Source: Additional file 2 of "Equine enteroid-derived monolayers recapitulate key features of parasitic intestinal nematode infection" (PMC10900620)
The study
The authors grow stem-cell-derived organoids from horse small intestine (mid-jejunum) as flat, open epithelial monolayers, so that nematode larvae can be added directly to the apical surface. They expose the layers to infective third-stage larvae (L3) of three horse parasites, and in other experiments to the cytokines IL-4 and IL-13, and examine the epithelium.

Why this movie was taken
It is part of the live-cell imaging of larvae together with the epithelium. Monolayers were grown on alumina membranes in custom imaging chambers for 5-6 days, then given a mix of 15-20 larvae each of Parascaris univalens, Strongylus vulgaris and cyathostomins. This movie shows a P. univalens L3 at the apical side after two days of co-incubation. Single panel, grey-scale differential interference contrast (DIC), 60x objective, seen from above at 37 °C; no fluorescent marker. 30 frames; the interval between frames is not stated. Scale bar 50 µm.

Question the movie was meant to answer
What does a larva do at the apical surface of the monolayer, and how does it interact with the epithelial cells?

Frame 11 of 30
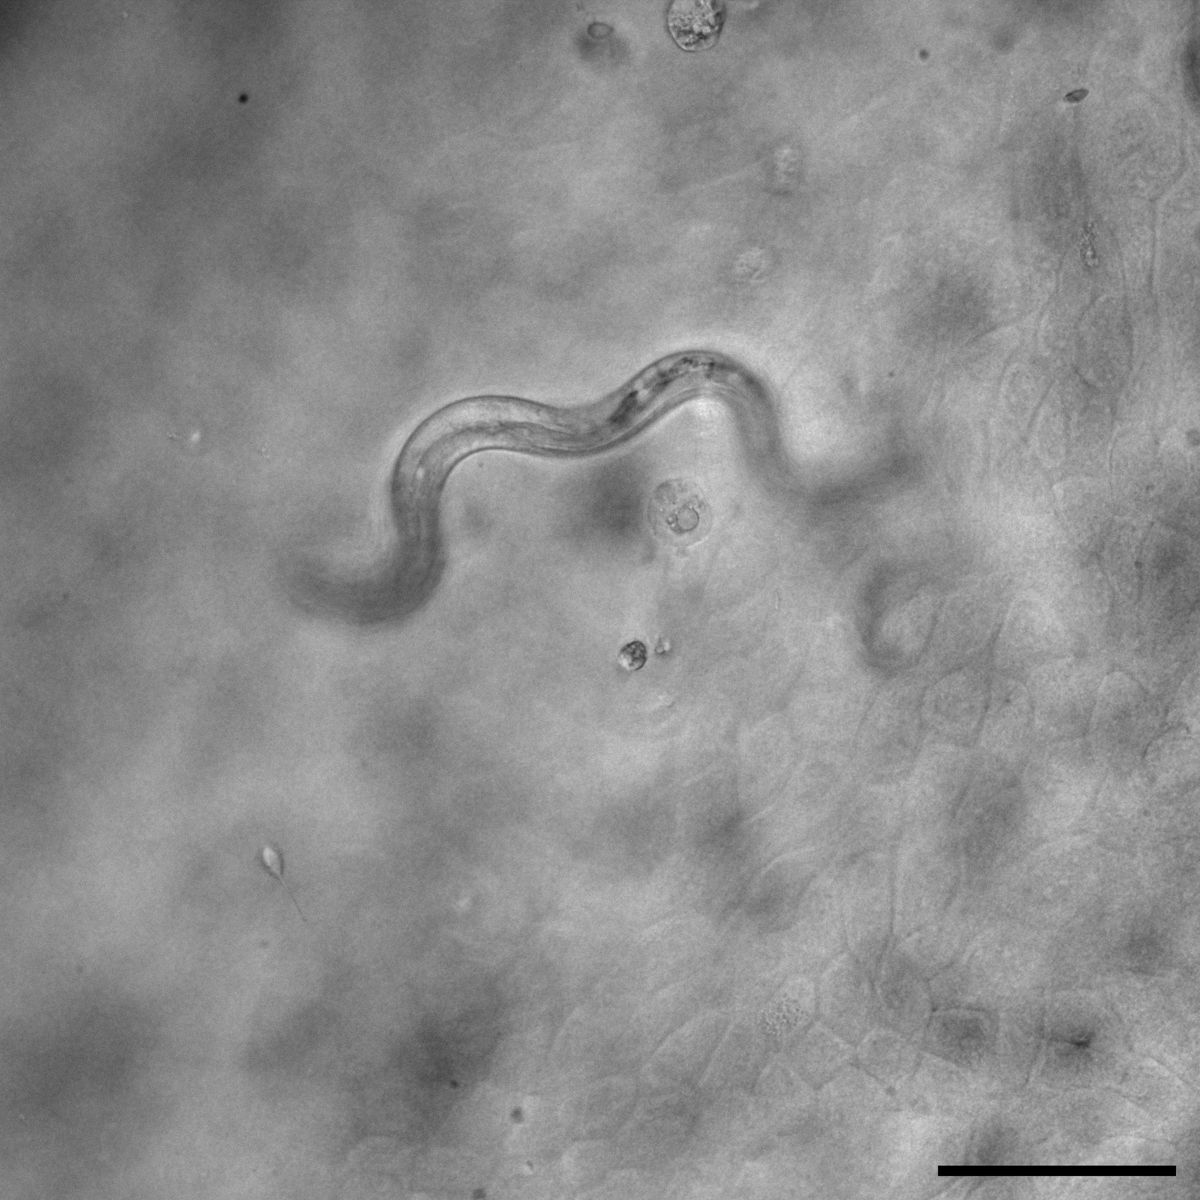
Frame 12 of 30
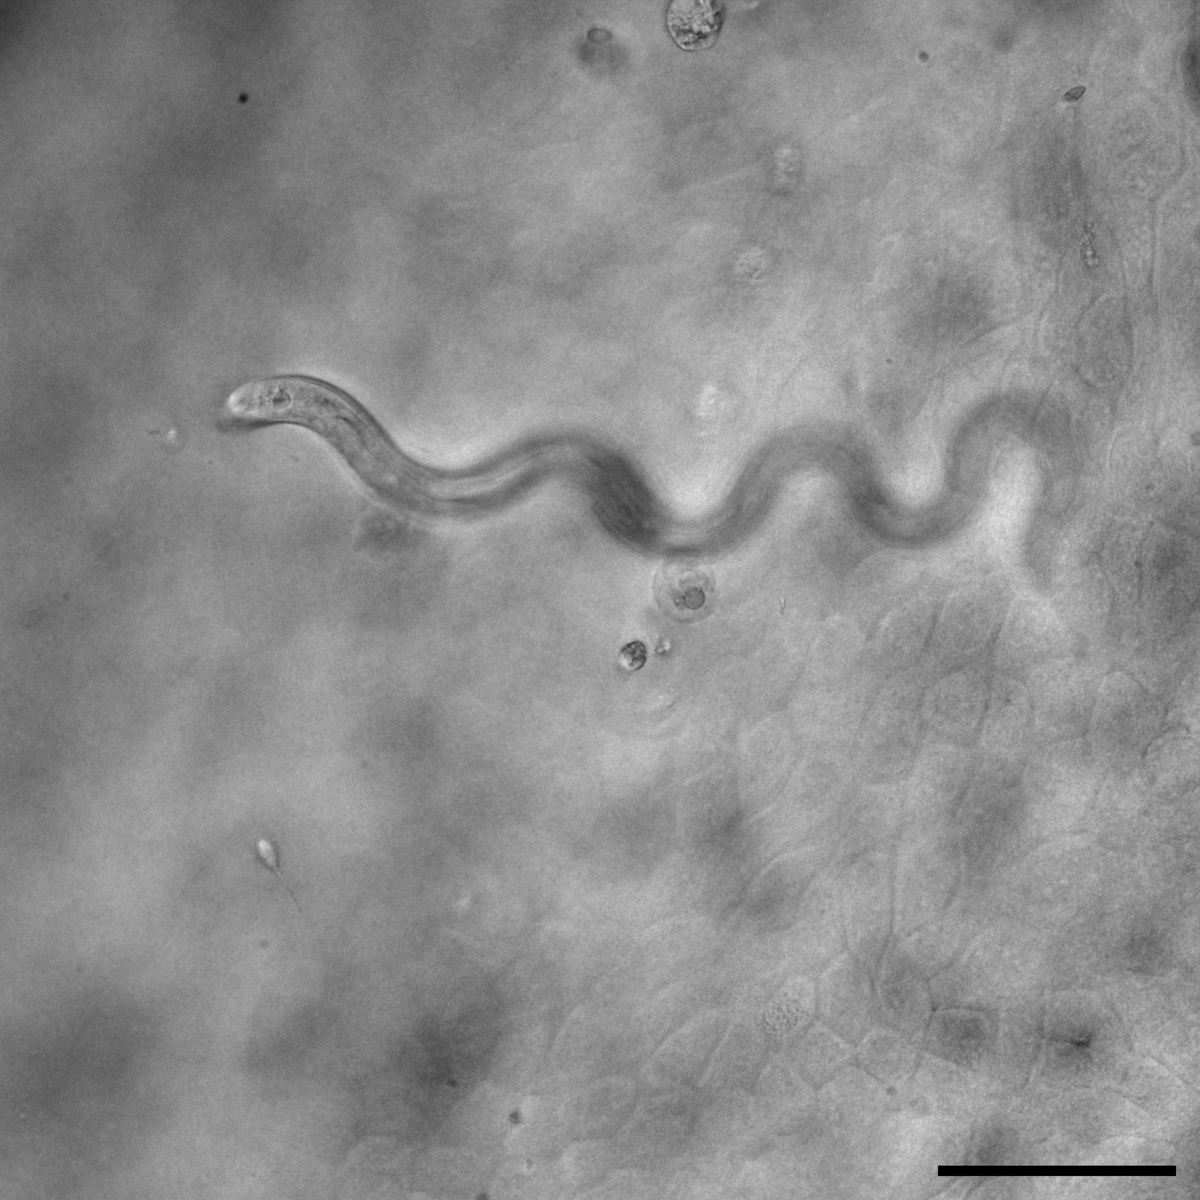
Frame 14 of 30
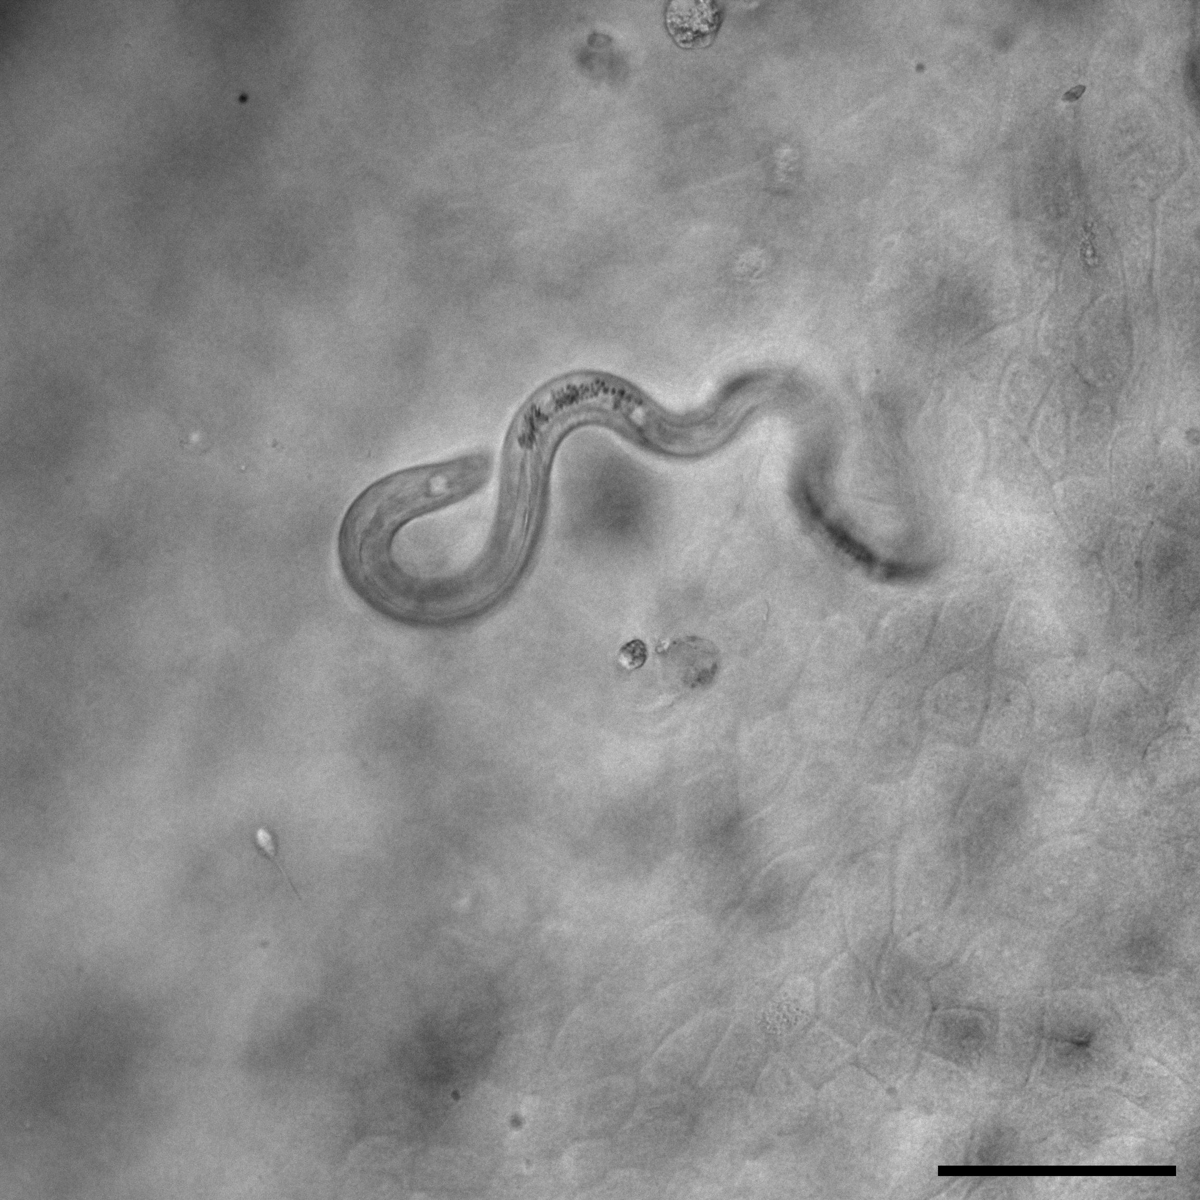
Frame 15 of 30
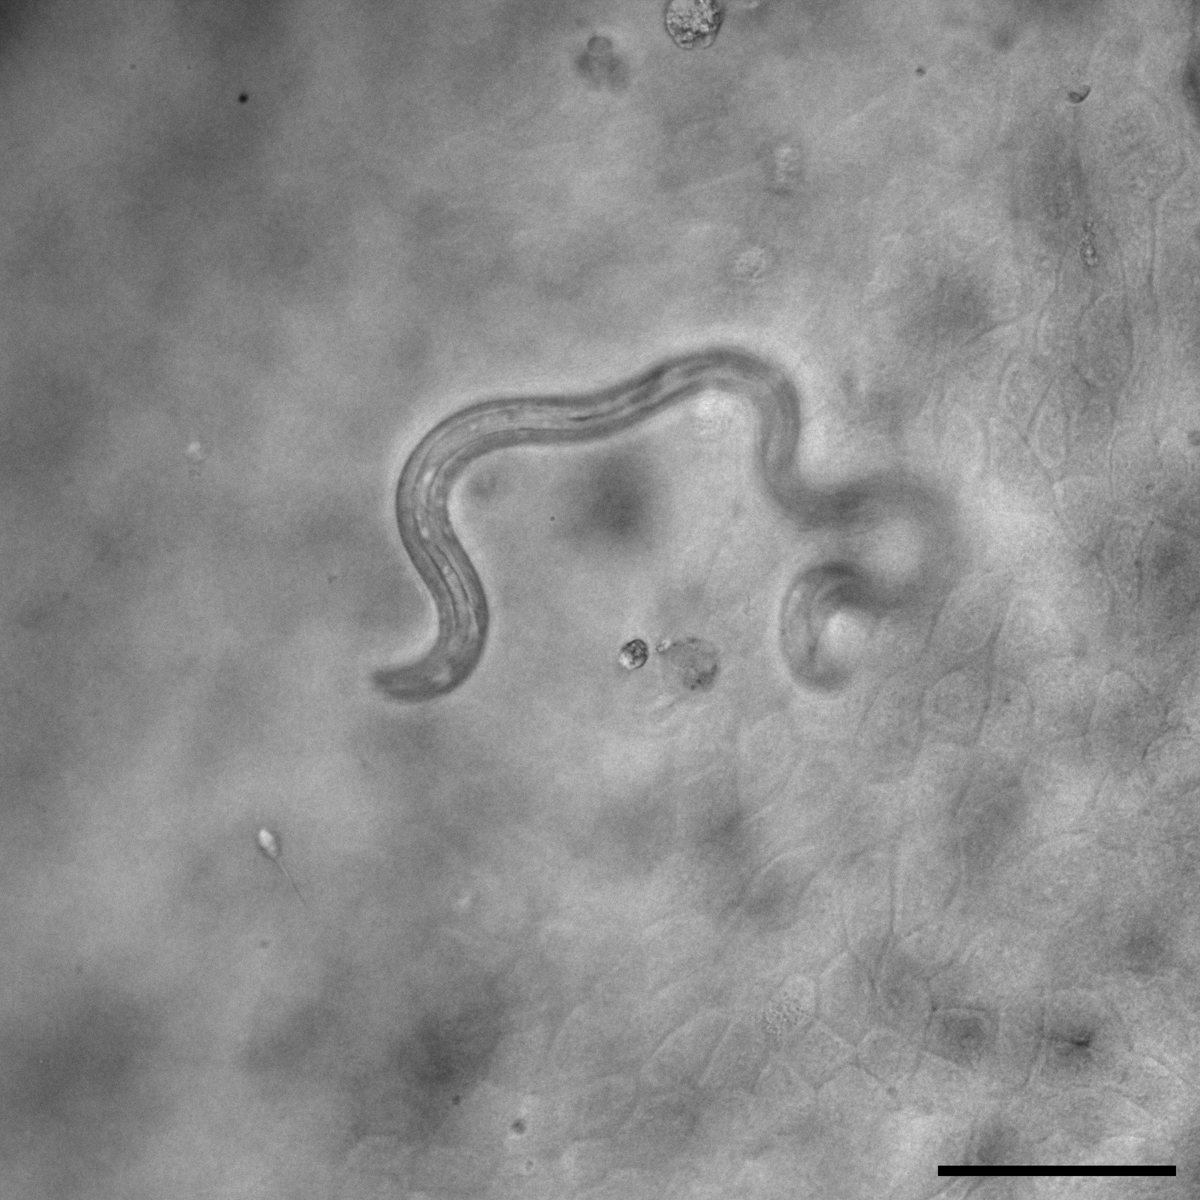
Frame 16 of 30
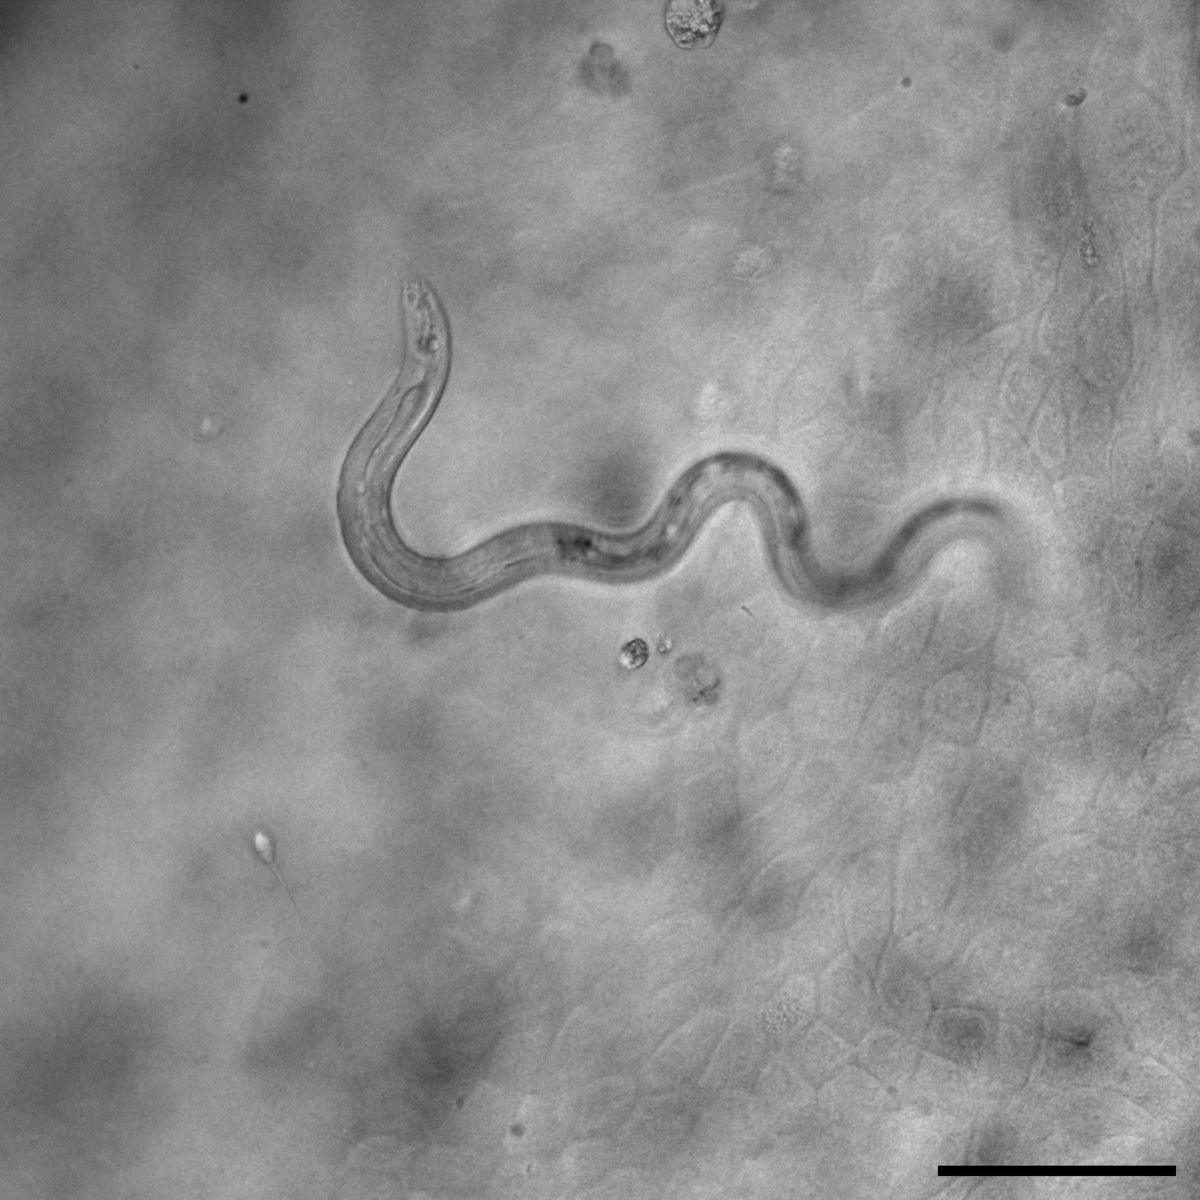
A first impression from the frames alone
The larva gains ground toward its blunt end, despite seeming to thrash in place. Seen: the granule boundary is a landmark fixed in the worm, so it tracks travel better than the tips. It lies near the vacuolated cell and blurred dark spot in frames 4-11, shifts toward the blunt-end side by frames 14-16, is clearly farther away in frames 22-26, and is farthest in frames 28-30. My eye estimate is 60-90 µm overall. Comparing extended waves, the opposite tip also ends about 50 µm farther from the epithelium in frame 30 than in frame 12, while the blunt end leaves the field. This revises my notes, which judged travel from tips that bending can move either way. Inference: the larva makes slow, inefficient progress led by the blunt end and away from the focused epithelium, which would also favour that end as the head. Passive transport is less likely because the loose clump near the field edge drifts in a different direction.

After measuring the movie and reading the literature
Thrashing horse worm larva advances head first
Although this single young horse roundworm seems to thrash on the spot, its whole body shifts about 50-75 µm (roughly a quarter of its length) toward its probable head end over 20 movie frames, as ordinary slow nematode movement would give.

One third-stage Parascaris univalens larva was filmed for 30 frames above a horse intestinal cell layer. It seems to thrash on the spot. The first reader proposed that it gains 60-90 µm toward its blunt end, judged from where dark gut granules begin.

The displacement is real, in this one larva. Two limits come first: no frame interval is given, so no speed or wave direction can be measured, and the only other movie cannot test repetition because its worm exceeds the field.

The background is steady to 0.2 µm. The granule boundary, placed by hand in 10 frames, goes from x = 128 µm in frame 11 to 53 µm in frame 30, with 5 of 5 late points beyond all early ones. Hand-traced midline centroids fall from 128-152 µm in frames 11-16 to 71-91 µm in 7 of 7 late frames. An automatic outline on all 20 frames, without hand points, gives 50-54 µm at three thresholds; at the strictest one, a poorly detected late frame overlaps the early range. The tail tip shifts 51 µm.

Some measurements limit the claim. The centroid partly rebounds after frame 22, which is itself foreshortened. A large jump between frames 21 and 22 looked convincing, but a straight line fits the landmark better than a step, while the centroid slightly prefers the step. Whether progress is steady or stepped is undecided.

Passive carriage is unlikely but not excluded. Four of five free objects do not share the worm's shift; a clump at the far upper right does move partly that way in frames 28-30, after most of the shift.

The blunt end is probably the head: a clear tube of about 100 µm precedes the gut granules, as expected in ascarid larvae (established knowledge). That it leaves the epithelium is not supported: sharpness declines gradually leftward, which suggests an out-of-focus, tilted layer.

A tail push-off from a small fixed body is only a speculation: one candidate event, and a second tail curl in frame 29 brought no clear gain.

The source paper already says the larvae remain motile across the surface; Figures 1, 5 and 6 and the primer supplement show no track. Undulatory locomotion is well measured in C. elegans, and crawling speed in infective larvae of other species. My limited searches found no Parascaris larval track. What is new is one measured displacement of an ordinary behaviour. Interest is low.

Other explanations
1) Carriage by fluid: about 8%. For: 1 of 5 tracked objects, only in the last three frames and at the far edge. Against: 4 of 5 do not share the shift.
2) Posture or tilt artefact: about 10%. For: f1-10 are coiled; some late frames miss head or tail; f22 is foreshortened. Against: frames with matched projected length (f12, 13, 16 at 255-261 µm; f23, 27, 29, 30 at 254-258 µm) have centroids 140-152 against 75-91 µm.
3) Tail push-off from the small fixed body, a sub-mechanism of active movement and not exclusive: about 8%. For: 1 event; in f21 the tail hooks round the body in the same focal plane and the worm is extended and shifted next frame. Against: a line fits the landmark better than a step; the tail curls round the same body again in f29 with no clear centroid gain by f30 (76 to 75 µm); the body moves about 1 µm or less around f20-22 and its match is poor (0.44 in f21).
4) Stage drift or splice: under 1%.

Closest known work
Nearest: PMC10900620 (opened), same movie, larvae said to be motile across the surface. Left as new: only the measured 50-75 µm headward shift of one larva.
PMC4277086 (opened in passages): C. elegans crawling and swimming, bends pass head to tail; same kind of undulatory locomotion, but with time base and wave analysis.
PMC6104121 (opened in passages): Ascaris suum L3 on porcine epithelial monolayers; motility checked by eye, motor-activity genes raised, increased locomotion suggested; no tracks in the passages read.
PMC4133384 (opened in passages): automated crawling speeds of infective larvae of other parasitic nematodes; not ascarids on epithelium.
PMC10357624 (opened in passages): A. suum L3 viability; motility named as a common, subjective readout.
PMC8805028 (opened in passages): the DIC chamber method; tracks Salmonella and Giardia swimming over enteroid layers, no worms in the passages read.
PMC4401813 (abstract only): thrashing of C. elegans carrying a Parascaris gene.

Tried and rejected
A single-burst reading: suggested by the centroid, rejected as unproven because the landmark fits a line better and f22 is foreshortened. First segmentation included edge clumps and free debris; redone without them. Frames 1-10, 17-20, 24 and 26 not hand-traced (body steep, overlapped or blurred); 11-30 all covered by the automatic test, which is unreliable where little of the worm is detected (f24-25 at the strictest threshold). Wave direction not measured: postures change too much between frames and the interval is unknown. Vacuolated cell after f20 goes out of focus; late positions read off gridded crops. S. vulgaris movie cannot test repetition.

